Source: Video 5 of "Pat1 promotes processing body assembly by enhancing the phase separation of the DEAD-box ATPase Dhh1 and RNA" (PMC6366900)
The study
The authors use budding yeast (S. cerevisiae, W303 background) and purified proteins to test how the RNA-binding protein Pat1 and the DEAD-box ATPase Dhh1 affect processing bodies (PBs), which are cytoplasmic granules of mRNA and mRNA-decay proteins.

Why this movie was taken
It belongs to a set comparing wild-type Dhh1, two Dhh1 point mutants and cells lacking Dhh1. Here the cells express Dhh1 R295D, a mutant reported earlier not to bind Pat1. They were grown in glucose medium and treated with 10 µM hippuristanol, a drug that inhibits eIF4A and so blocks translation initiation; it allows PB formation to be tested without glucose starvation. Markers: Dhh1 R295D-GFP and the PB protein Dcp2-mCherry; a PB is scored as a focus containing both. Three panels of the same field, unlabelled: from the colours, probably GFP (left, grey), mCherry (middle, grey) and merge (right, GFP green, mCherry red). Wide-field fluorescence, single plane, every 5 min for 3 h. No clock or scale bar is visible in the frames supplied; the file holds more frames than this interval implies, so time per file frame is uncertain.

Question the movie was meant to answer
How are the two markers distributed in these cells during hippuristanol treatment, and does that change over time?

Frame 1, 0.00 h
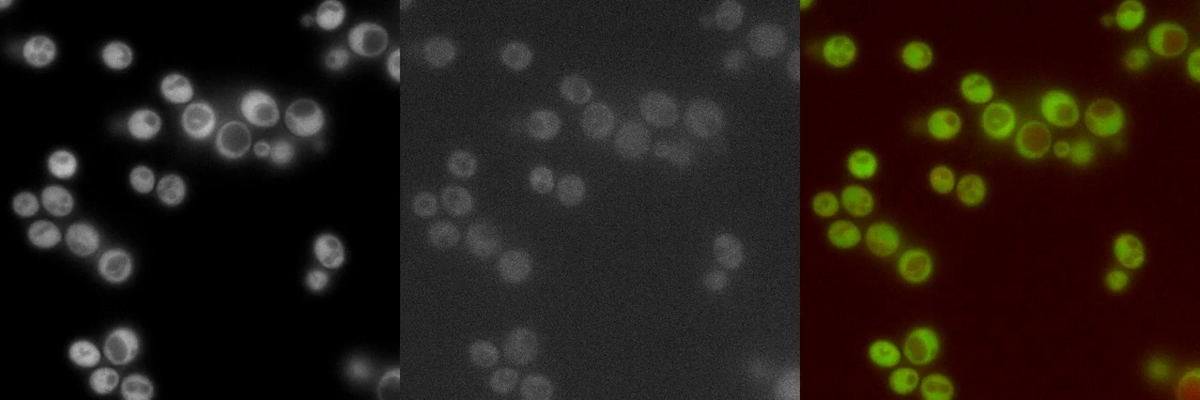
These budding yeast cells carry Dhh1 R295D, a DEAD-box ATPase variant, and Dcp2, the catalytic subunit of the mRNA decapping enzyme. In actively translating yeast, ribosomes occupy most mRNAs and both proteins are largely dispersed. When initiation fails, mRNAs leave polysomes, and Dhh1 bound to ATP and RNA can condense with Pat1, Dcp2 and other decay factors into PBs. Hippuristanol blocks eIF4A, so it should supply ribosome-free mRNA while glucose remains available. R295D was reported not to bind Pat1, so the experiment asks whether freed mRNA is enough for PB assembly when that contact is lost.

At this point the cells show no clear PBs. Dhh1 R295D-GFP fills the cytoplasm smoothly and leaves darker compartments, mostly vacuoles; in a few cells one large vacuole squeezes the cytoplasm into a rim. The faint brightness within one such vacuole is probably out-of-focus cytoplasm rather than a granule, since Dcp2 has no matching focus. Dcp2-mCherry is weak and diffuse, barely above background, and some of that signal may be autofluorescence, so small Dcp2 assemblies could be missed. Diffuse markers fit a cell that has not yet responded to the drug, but this frame alone cannot tell that from an assembly defect.

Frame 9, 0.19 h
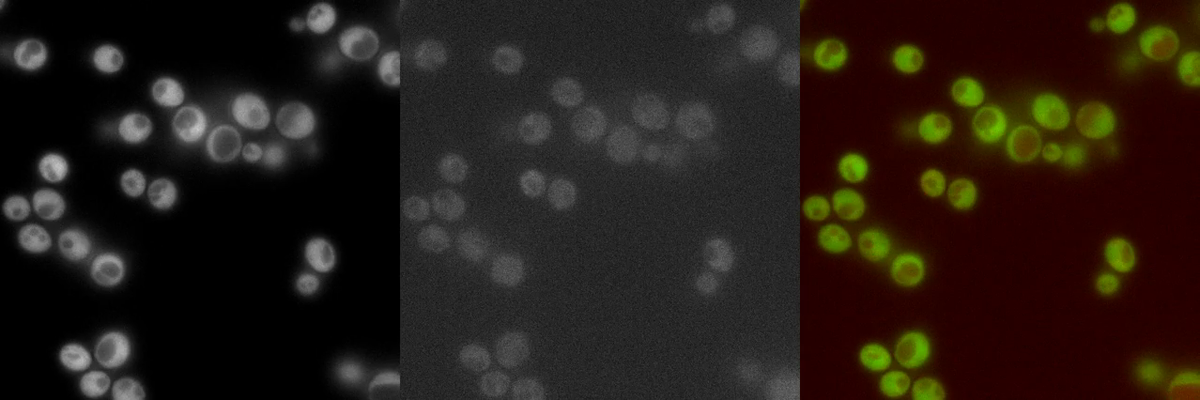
The cells still have not assembled PBs: over these first minutes Dhh1 R295D stays dissolved throughout the cytoplasm, and Dcp2 stays faint and diffuse, with no focus shared by the two. Runoff of ribosomes after eIF4A inhibition should take only minutes, so free mRNA may already be accumulating. If so, it has not been enough to condense this Dhh1 variant, as a weakened Pat1 contact would predict. Slow drug entry or slow assembly would look the same this early, and translation itself is not measured here.

Some growth is still under way. The small cell next to the vacuole-filled one widens by about a fifth, as a bud would if it were still drawing on material made before the block, although rising into focus could add to this.

The excluded volume also changes. In several cells the dark compartments, mostly vacuoles, shift between lobed and rounder outlines, and the Dhh1-filled cytoplasm reshapes around them. Vacuoles probably move or remodel, but rotation or a focus shift in this single plane could do the same. The faint patch inside one large vacuole is gone by mid-interval, supporting the earlier reading that it was not a granule.

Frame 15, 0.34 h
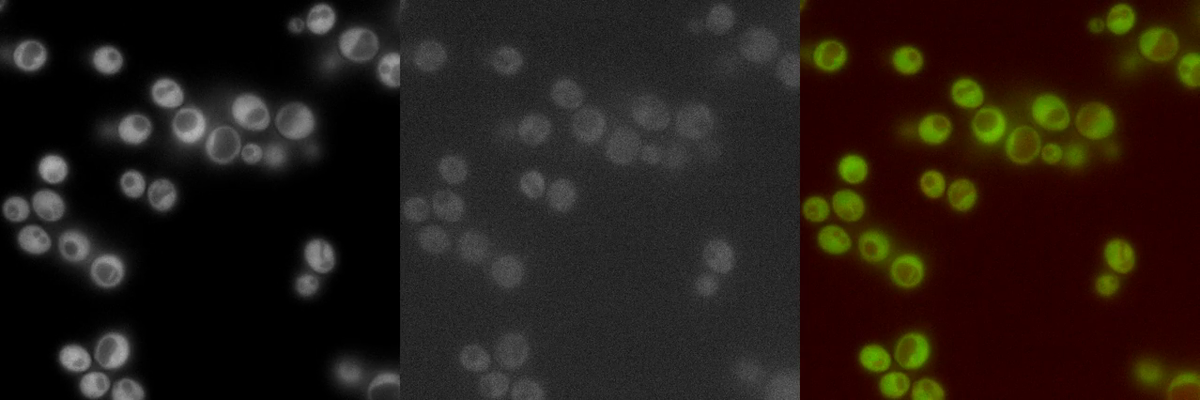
The cells still hold Dhh1 R295D in a dispersed state. Its signal stays smooth across the cytoplasm, and Dcp2 gathers into no focus and gains no brightness. By now ribosome runoff should be well advanced if the drug is acting, so slow drug entry is becoming a weaker explanation. The result fits freed mRNA being insufficient to nucleate PBs when Dhh1 cannot engage Pat1, although this strain alone cannot prove that.

The vacuoles change instead. Two cells that had several small or lobed dark compartments now show one larger, rounder one, and a nearby cell also goes from a lobed to a single round vacuole. Vacuole fusion could do this, but another neighbour goes the opposite way, from round to elongated, so vacuole movement through the focal plane is as likely. The shapes change together in one step because the file probably repeats each exposure, so this is not a synchronized response.

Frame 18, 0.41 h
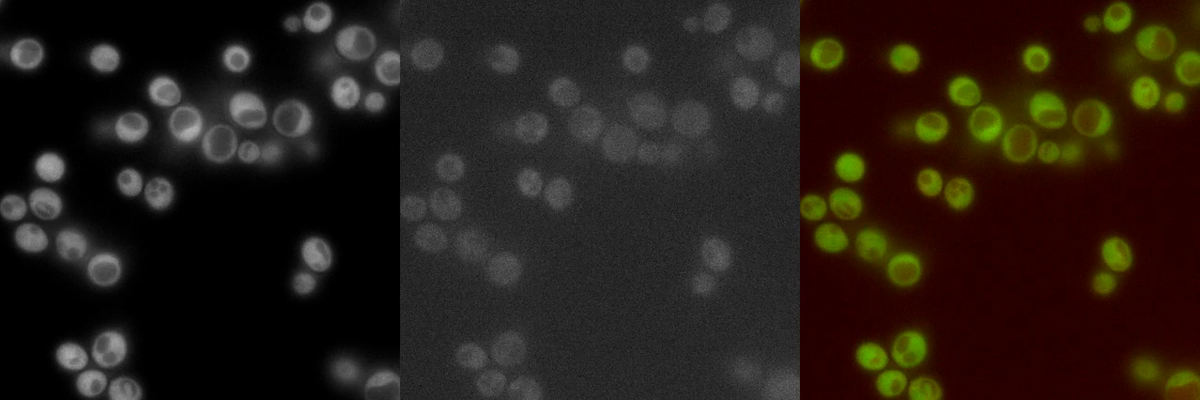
The cells still keep Dhh1 R295D and Dcp2 dispersed, with no shared focus, so PB assembly has not begun at the resolution of this plane. Three cells are newly in view, a single round cell and a larger cell with a small neighbour, possibly its daughter. Yeast needs over an hour to grow a cell of that size, so these cells probably floated in and settled rather than being born here. They add a small independent sample, and they match the residents: Dhh1 R295D is smooth around the vacuoles and Dcp2 is equally faint. The lack of PBs is therefore not peculiar to the cells first in view.

Vacuoles keep changing outline. In two neighbouring large cells the vacuole now shows a broader, sharper section, pushing Dhh1-rich cytoplasm into a crescent. Since some cells are evidently loose, rolling or a small focus change could explain this as well as vacuole remodelling, and it need not be a drug response.

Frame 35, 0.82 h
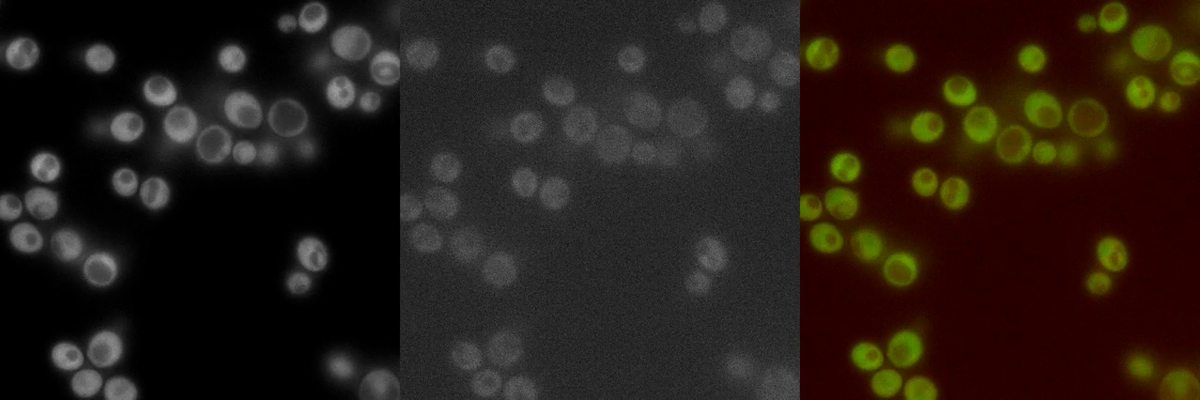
The cells still assemble no PBs. Dhh1 R295D remains smoothly spread through the cytoplasm, and Dcp2 neither brightens nor gathers into a focus. The block therefore looks sustained rather than merely late, which fits a requirement for Pat1 contact, although only the wild-type comparison can show that hippuristanol was active here.

Two cells briefly hold a Dhh1-bright patch against or within the vacuole, but both patches fade and Dcp2 does not join them. They are probably cytoplasm lying between vacuole lobes rather than condensates.

The small cell that widened from the start now stalls: it reaches about one and a half times its first diameter by about 0.5 h and then holds that size. Exhaustion of newly made protein would do this, and so would a bud simply finishing its growth. No new buds are evident, which would also fit blocked translation, but the interval is too short to tell.

The vacuoles keep moving, and the changes reverse. One cell goes from three small dark compartments to a single slit, then two lobes, then a band, while a neighbour's cytoplasmic crescent shifts from one side to another and finally nearly disappears from this plane. Reversal makes the earlier idea of vacuole fusion less likely than repositioning or cell rolling.

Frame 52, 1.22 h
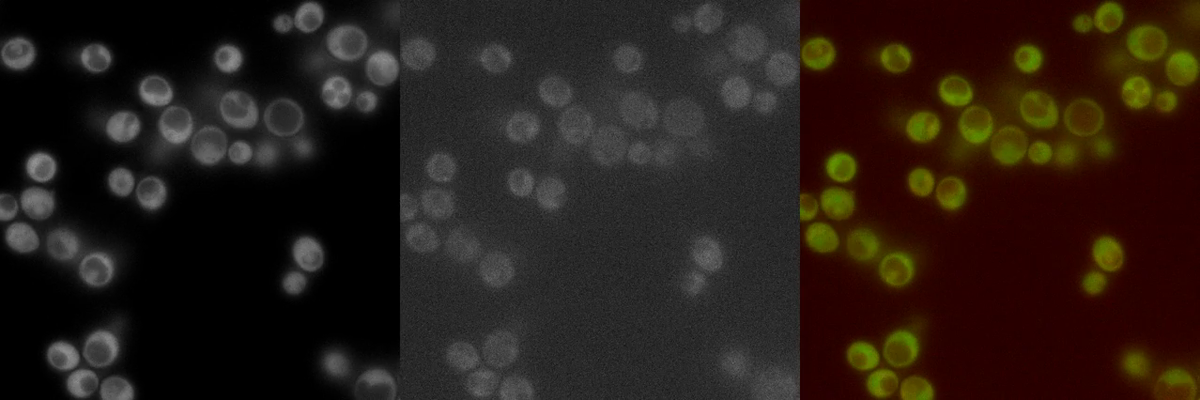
The cells still form no PBs. Dhh1 R295D stays abundant and evenly dispersed in the cytoplasm, so the lack of foci is not due to loss of the protein. Dcp2 remains faint and diffuse. In the last exposure one cell shows a faint Dcp2 point at its rim, barely above the noise and with no matching Dhh1 focus, so it does not count as a PB.

A Dhh1-bright patch appears inside one large vacuole, lasts briefly and vanishes, and Dcp2 does not join it. Another cell's broad Dhh1-bright disc, enclosed by a dark ring, also blurs away. Both are probably cytoplasm folded between vacuole lobes.

Vacuoles keep repositioning: one swings from one side of its cell to another, and one cell ends with several lobes. Existing small cells do not visibly enlarge and no clear new buds appear, which is consistent with blocked translation but, with timing uncertain, only weak support for it.

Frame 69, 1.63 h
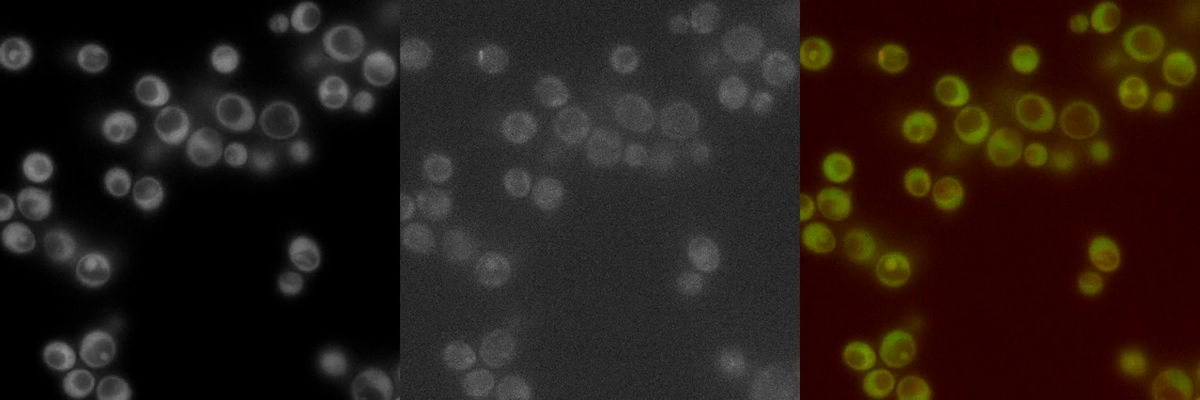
The cells still form no clear PBs, but Dcp2 now gathers into its first distinct foci, both at the edge of one cell. A small spot appears on one side around 1.4 h, is gone by the next exposure, and a brighter, slightly drawn-out one is present on another side at the end. Dhh1 R295D has no matching spot either time, so neither scores as a PB. Dcp2 can associate with other decay factors, so this may be one small assembly without Dhh1 moving through the plane, but an autofluorescent particle is also possible.

Elsewhere Dhh1 R295D stays dispersed. One large vacuole acquires a Dhh1-bright patch that lasts longer than earlier ones, with perhaps a slight Dcp2 rise. Both proteins would brighten in a fold of cytoplasm, and the patch is broad, so I favour that over a condensate.

Vacuoles keep repositioning: one cell's lobed compartment becomes a single round one and stays so to the end. The dark compartments also take up more of the cells, about two fifths of the section on average against little more than a quarter in the first 0.8 h, so some vacuole fusion or swelling is likely as well as movement.

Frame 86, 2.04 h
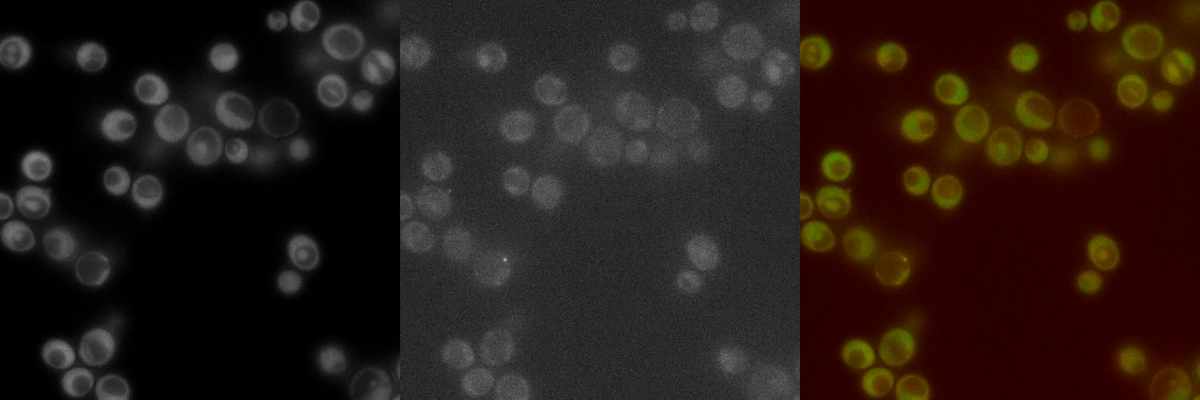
The cells still form no convincing PBs. Most keep Dhh1 R295D dispersed, and Dcp2 foci remain rare. The Dcp2 spot at one cell's edge fades, brightens sharply around 1.9 h, then dims again, without a clear Dhh1 partner. A mobile particle crossing the focal plane probably explains this better than repeated assembly. Late on, Dcp2 also appears as a compact spot at the rim of a large-vacuole cell. Dhh1 is slightly brighter along that rim, making this a possible PB, but a thin cytoplasmic edge could give the same overlap.

That cell and another with a large vacuole abruptly lose much of their Dhh1 signal at the end, while their mCherry-channel signal largely persists. Leakage of soluble Dhh1 from damaged cells is possible, as is a shift to a more vacuole-filled plane; the remaining mCherry-channel signal may then be mostly autofluorescence. Before this loss, the first cell's Dhh1-bright patch vanished and returned without a Dcp2 focus, supporting cytoplasm between vacuole lobes.

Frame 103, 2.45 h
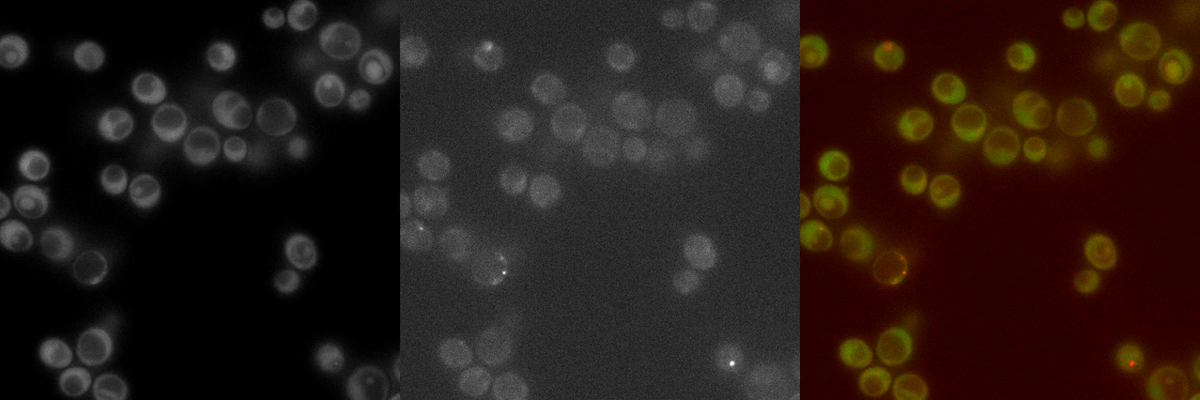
Dcp2 now gathers into foci in more cells, and Dhh1 R295D joins some of them. The large-vacuole cell turns still as well as dim: its rim pattern barely changes between exposures, with one bright Dcp2 spot and one or two weaker ones fixed in place. Small Dhh1 points sit at the same places, so these are the best PB candidates so far, though a thin cytoplasmic rim could concentrate both signals. Energy-depleted yeast acidify and their cytoplasm stops moving [PMC4850707]. Since acid dims GFP more than mCherry, a stressed, acidified cell is my guess here.

By the end, another cell holds a bright Dcp2 spot with a faint Dhh1 point close beside it, possibly one moving particle caught in successive exposures of the two channels. A third cell's Dcp2 patch appears, disappears and returns on its other side without Dhh1, and two more cells show a brief Dcp2 spot. These may be assemblies without Dhh1 or autofluorescent particles.

The other Dhh1-depleted cell regains its signal by the next exposure, so leakage looks wrong for it. At that moment about five small Dcp2 spots ring its rim, some with Dhh1 points, and all are gone one exposure later. Elsewhere a round Dhh1 patch becomes forked, then moves aside without Dcp2, as cytoplasm between vacuole lobes would.

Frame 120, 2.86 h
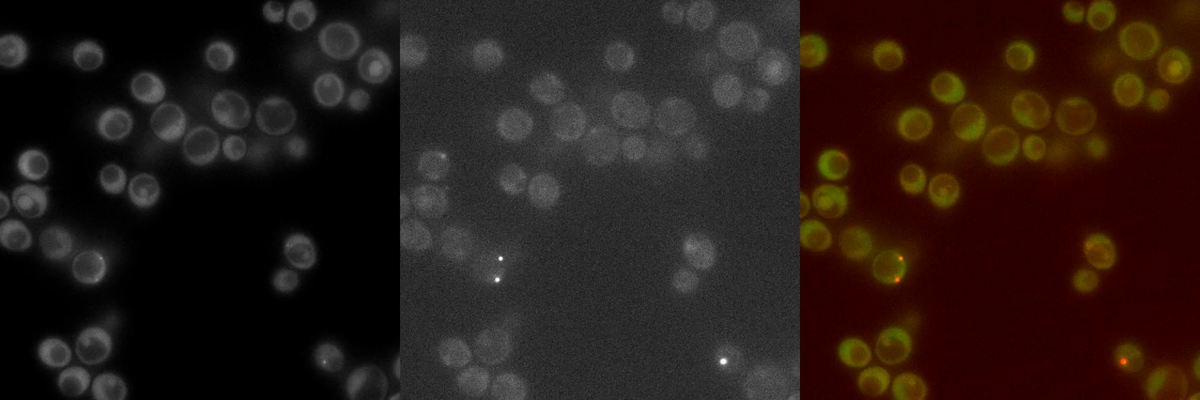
Two cells now hold small foci where Dhh1 R295D joins Dcp2, the most convincing PB candidates so far. The large-vacuole cell's rim spots sharpen in both channels around 2.7 h; by the end it has two bright Dcp2 foci, each with a compact Dhh1 point. The other cell's bright Dcp2 focus vanishes, returns by 2.7 h with a Dhh1 point close beside it, and keeps one in every exposure after that, the two coinciding at the end. It shifts position each time, so a single particle moving in and out of the plane is likely. A third cell's Dcp2 spot moves along its edge and is bright at times, but gains no clear Dhh1 partner. Nearly all other cells keep Dhh1 dispersed. Reduced Pat1 contact may therefore make assembly rare and late rather than impossible, with residual binding or Dcp2's other partners perhaps recruiting some Dhh1.

The large-vacuole cell also regains Dhh1 signal in one step, so my leakage idea now looks wrong for it too. Its rim pattern is the same before and after, which argues against a change of plane as well. Recovery of quenched GFP as the cytoplasm's pH rises would fit, but nothing here measures pH. An earlier Dcp2 patch in another cell disappears, and vacuoles keep repositioning.

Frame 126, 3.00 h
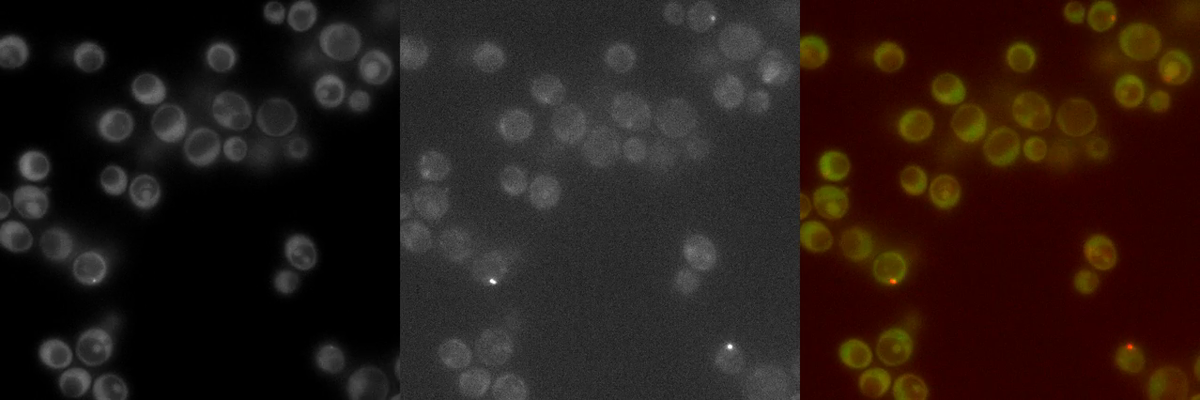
The cells end the movie with Dhh1 R295D still dispersed in nearly all of them and Dcp2 foci confined to a few. In the large-vacuole cell, two Dcp2 spots give way to one elongated spot at the rim. They may have come together, or one may have left the plane while the other moved during exposure. A small Dhh1 point lies with it. In the other candidate cell, Dcp2 shifts from inside the cell to its edge, and a small Dhh1 point is at the edge with it. The two proteins have moved together, which strengthens my reading of that focus as a PB, although it holds far more Dcp2 signal than Dhh1 signal above the surrounding cytoplasm. Another cell gains a small Dcp2 spot without clear Dhh1.

Dcp2 assemblies therefore seem able to form with little or no Dhh1, while freed mRNA rarely condenses this variant. That fits a need for Pat1 contact, but the wild-type comparison must show that the drug worked. Vacuoles, meanwhile, keep repositioning.

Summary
In growing yeast, ribosomes occupy most mRNAs. Blocking eIF4A should free mRNA, which Dhh1, Pat1 and Dcp2 can condense into PBs. In this movie, freed mRNA was evidently not enough for most cells. From 0 to about 1.4 h, Dhh1 R295D stayed dissolved in cytoplasm shaped by the vacuoles, and Dcp2 was faint and diffuse. From about 1.4 h, Dcp2 gathered into small foci in a few cells, at first without Dhh1. Late in the movie two cells carried Dcp2 foci with small Dhh1 points: a large-vacuole cell, from about 2.0 h, and a cell whose focus and Dhh1 point moved together at 2.9–3.0 h. About half of the brightest Dcp2 foci had a Dhh1 partner, nearly all in vacuole-filled cells and this second cell. In the wild-type movie of the same set, two-protein foci appear within the first half hour and spread to many cells; bright Dcp2 foci are about twelve times as many, and some four fifths have a Dhh1 partner.

Dhh1-GFP dimmed by just under half, as much as in wild type, so photobleaching probably explains it rather than loss of the mutant protein. Vacuoles kept repositioning and also came to fill more of the cells; the cytoplasm between their lobes explains the broad Dhh1 patches better than condensation does. Cells that came into view around 0.4 h probably settled from the medium. The pattern fits weakened Pat1 contact making PB assembly rare and late.

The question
The movie answers the distribution question fairly clearly, but does not exclude PBs. Dhh1 R295D is cytoplasmic and diffuse in nearly all cells throughout (0.00, 0.41, 1.22, 2.45 and 3.00 h). Dcp2 changes: it is diffuse through 1.22 h, then forms bright foci in a few cells at 2.45 and 3.00 h, two of which hold a small Dhh1 focus at the end. A single plane and weak mCherry signal could hide small PBs. The file holds 30 distinct exposures, so at 5 min each it would span about 2.4 h and the hours given here may run long. The wild-type movie shows that the treatment can induce PBs, but not that translation was blocked in these cells or that lost Pat1 binding is the cause; that needs a translation assay and a binding test.

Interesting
1. Dcp2 forms some foci without Dhh1 after about 1.4 h. The other Dhh1 point mutant also gains late Dcp2 foci, mostly without Dhh1, whereas the field of cells lacking Dhh1 gains almost none. Dcp2 may assemble through Edc3, Pat1 or its own disordered tail, or some may be autofluorescent particles. Confidence is moderate that the foci are real and low on mechanism. Untagged cells, an Edc3 marker and *edc3Δ* cells would test this.

2. Two vacuole-filled cells lost Dhh1-GFP signal together near 2.0 h while mCherry held, and rim foci of Dcp2 appeared, some with Dhh1. One recovered by the next exposure; the other stayed dim and almost motionless for about half an hour, then brightened in one step with its pattern unchanged. Transient acidification could dim GFP and stiffen the cytoplasm, as in energy-depleted yeast [PMC4850707], and stress may favour assembly. Confidence is low, from two cells. A cytoplasmic pH sensor with viability stains would help.

3. One small cell widened about one and a half times in the first half hour and then stopped, while the other cells widened by only about 6% after the first half hour, as in wild type; no clear new buds appeared. Blocked translation could arrest growth, which would indirectly support drug activity. Confidence is low to moderate, given uncertain timing and possible light damage. Solvent-treated cells imaged identically, plus polysome profiles or puromycin labelling, would separate these.

